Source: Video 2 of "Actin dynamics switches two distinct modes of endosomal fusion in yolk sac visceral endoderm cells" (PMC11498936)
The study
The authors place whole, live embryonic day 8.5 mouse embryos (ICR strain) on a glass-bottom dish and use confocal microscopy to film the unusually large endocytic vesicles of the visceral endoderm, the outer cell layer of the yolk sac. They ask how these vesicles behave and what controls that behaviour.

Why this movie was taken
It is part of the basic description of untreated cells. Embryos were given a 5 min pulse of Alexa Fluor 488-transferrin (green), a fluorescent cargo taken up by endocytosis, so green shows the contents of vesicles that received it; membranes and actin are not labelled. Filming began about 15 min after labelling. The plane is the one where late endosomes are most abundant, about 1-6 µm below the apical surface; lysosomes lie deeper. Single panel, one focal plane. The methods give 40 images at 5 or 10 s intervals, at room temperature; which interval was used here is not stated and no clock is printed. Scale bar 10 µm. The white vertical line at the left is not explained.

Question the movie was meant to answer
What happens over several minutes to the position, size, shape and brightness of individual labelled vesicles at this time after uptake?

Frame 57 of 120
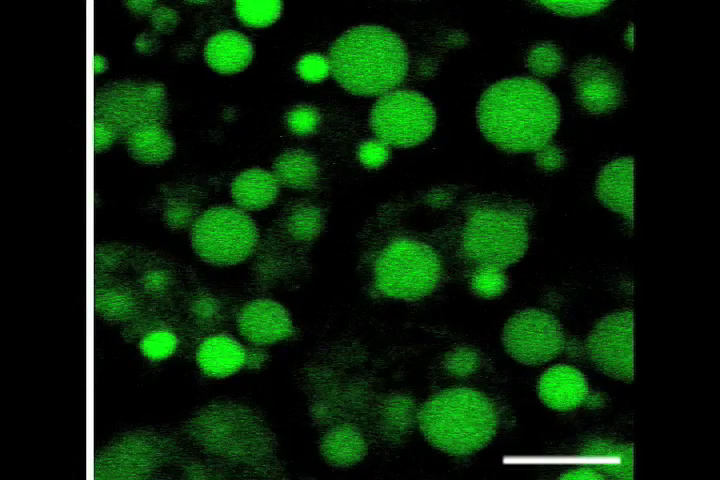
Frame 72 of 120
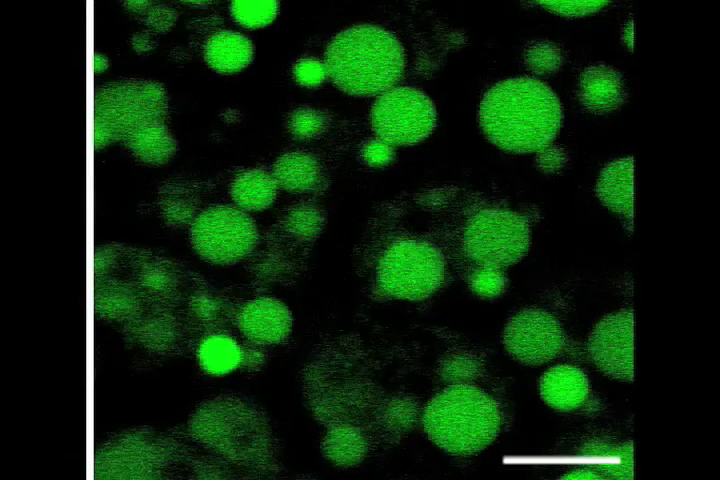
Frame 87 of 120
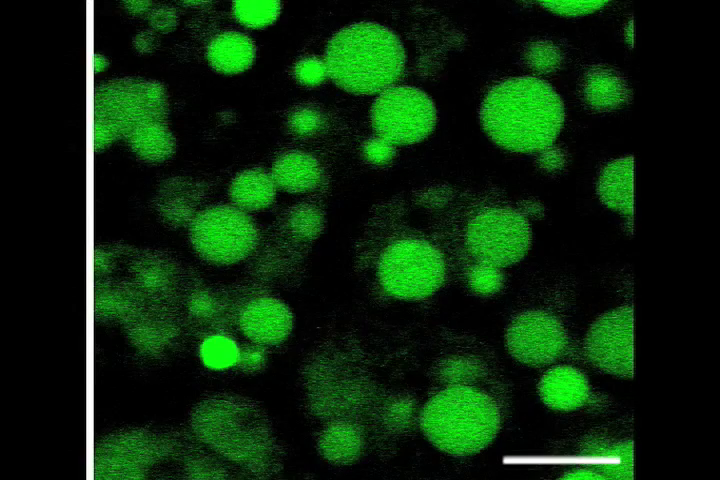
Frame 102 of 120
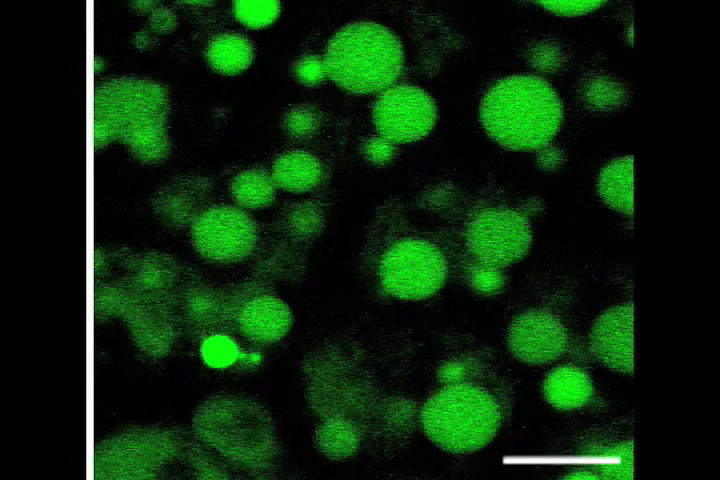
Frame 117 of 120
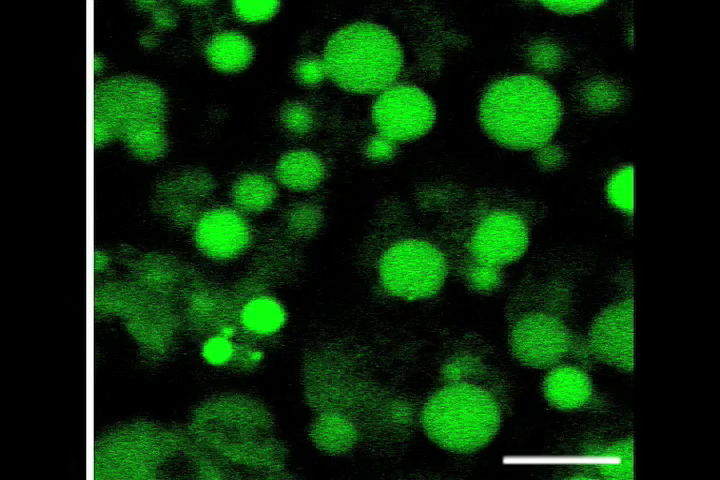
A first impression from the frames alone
A beaded, tubule-like chain forms as one endosome condenses, then seems to lose its link as the endosome starts a second shrinkage. Seen: a concentrated spot appears in the docked dim compartment at about frame 72, within about one image of the start of condensation. By frames 90-107 a thin bridge with a second bead joins spot and endosome. By 110 the bridge is faint or gone, and the spot stands apart through 117. A new bead appears on the endosome's upper side by about 113. Established: a shrinking sphere has excess membrane, and tubulation removes it from shrinking macropinosomes in macrophages. Inference: this may be membrane retrieval during late-endosome condensation, with beads formed by tube pearling before scission. Alternatively, the docked dim vesicle itself condenses and is pulled into a chain.

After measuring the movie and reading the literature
Bead beside one shrinking endosome, briefly bridged
In 1 of 6 shrinking endosomes tracked in this movie, a small bright bead appears beside the endosome as it starts to shrink, is joined to it by a faint bridge for about a minute and is then left apart, but counts do not show that beads belong to shrinking endosomes and the movie cannot show where the bead came from.

Late endosomes of the mouse visceral endoderm shrink and leave focus about 15 minutes after uptake; the paper explains this as slow emptying into an underlying lysosome. Does shrinkage also draw out a beaded tubule?

The needed tests come first. Continuity of a membrane neck cannot be tested, since there is no membrane label and one plane. Whether beads go with shrinkage could be tested, and came out negative: narrow peaks lay beside 22 of 41 shrinking and 48 of 82 stable vesicles (p=0.70); compact beads beside 1 of 6 and 1 of 11 in this movie, and 4 of 19 and 2 of 10 in Video 7. The detectors are crude, so this is absence of support, not refutation.

What is seen in one endosome is sound in outline. The movie is 40 images, each repeated three times, about 10 s apart by comparison with Figure 3A, which shows this field. The endosome keeps its size to frame 69, then shrinks. In the same image a spot appears 1.6 um beyond its edge, inside a docked dim compartment, and lasts 17 images. From frames 85 to 105 the gap is brighter than before or on the mirror side, then fades at 106-114; in the last image it is back at its earlier level. The field brightens by 12% just at frame 85, so the bridge's start is uncertain. The second bead is mostly a shoulder in the profile, and the later upper bead is by eye only.

The spot's position in a pre-existing compartment, and its appearance about 50 s before the bridge, speak for that compartment collapsing or receiving content (about 42%). Signal there rises 43% as shrinkage starts, which fits receipt of content but also shedding. Shedding of a tubule is possible (35%), helped by 2 of 12 shrinking endosomes displayed in Video 7, one with an extension into dark cytoplasm; that movie is of drug-treated cells and my scoring was not blind. Endosomes A and C here show no bead chain. Projection takes 23%.

Figure 3A prints the dots unmarked, and the passages read do not discuss them. Budding after osmotic shrinkage is known in macrophages. What remains new is one example in another cell type, its cause untested. A membrane label with fast z-stacks would decide.

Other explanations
1. Shrinkage-linked tubule or vesicle shedding from the endosome (about 35%). FOR: spot starts in the same image as shrinkage; on-axis signal exceeds mirror and flank lines for about 70 s; +43% local signal; a late bead touches the upper rim; in Video 7 one extension enters dark cytoplasm (images 12-20) and later stands apart. AGAINST: distal spot before visible bridge; no enrichment; endosomes A and C of this movie lose volume with haze or lobes but no bead chain; no membrane label.
2. Projection of separate small vesicles, with an apparent bridge from blur, out-of-plane signal and display (about 23%). FOR: one plane; saturation; brightness step at the bridge's start; y drift of 1-1.9 px from image 32; narrow neighbours are as common around stable vesicles; gap level returns to 102 at the end. AGAINST: mirror line has no comparable blur; spot stays in place for 17 images; vesicle sizes unchanged at the step.

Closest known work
Nearest opened: PMC9203271 (passages), macrophage macropinosome shrinkage: osmotic shrinkage facilitates budding through tubular extensions that bind BAR-domain proteins. Same: a large fluid-filled endosome loses volume and membrane buds. Differs: macrophage macropinosomes with ion-channel evidence, not visceral endoderm late endosomes said to fuse with lysosomes. PMC9630563 (passages): review of the sequence water loss, crenation, SNX/BAR recognition, tubulation; cites Freeman 2020 (not opened). PMC8325962 (passages): JIP4/Phafin2 recycling tubules on macropinosomes of RPE-1 cells, not tied to a condensation step. PMC11498936 (source, opened): same movie, bridge fusion with lysosomes. PMC10629499 (opened by keyword, no match): same cells. PMC8186482 (not opened, search result only): tethered lysosomal carriers and hourglass profiles, a lead for the docked-compartment reading. Left as new: only one well-followed example, in a different cell type, of a bead and transient bridge at the start of shrinkage, of unknown origin.

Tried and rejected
Against the first reading: compact-bead counts (1/6 vs 1/11 in Video 2, 4/19 vs 2/10 in Video 7, 1/5 vs 0/34 in Video 6, 0/1 vs 1/10 in Video 1) and narrow-peak counts per movie, shrinking vs stable: Video 2 3/6 vs 7/10, Video 7 11/19 vs 7/9, Video 6 3/5 vs 21/34, Video 5 5/11 vs 10/21, Video 1 0/0 vs 3/8; total 22/41 vs 48/82, p=0.70. Both found the known case; the first misses beads touching a rim, the second flags neighbours. Some tracks called shrinking change little by eye (e.g. Video 2 at 187,253). Distal spot precedes the bridge by about 50 s. Brightness step at image 28 coincides with bridge onset. Drift under 0.5 px over images 4-31, 1-1.9 px in y later. Content balance of the endosome not possible (saturated). Visual scoring was not blind.

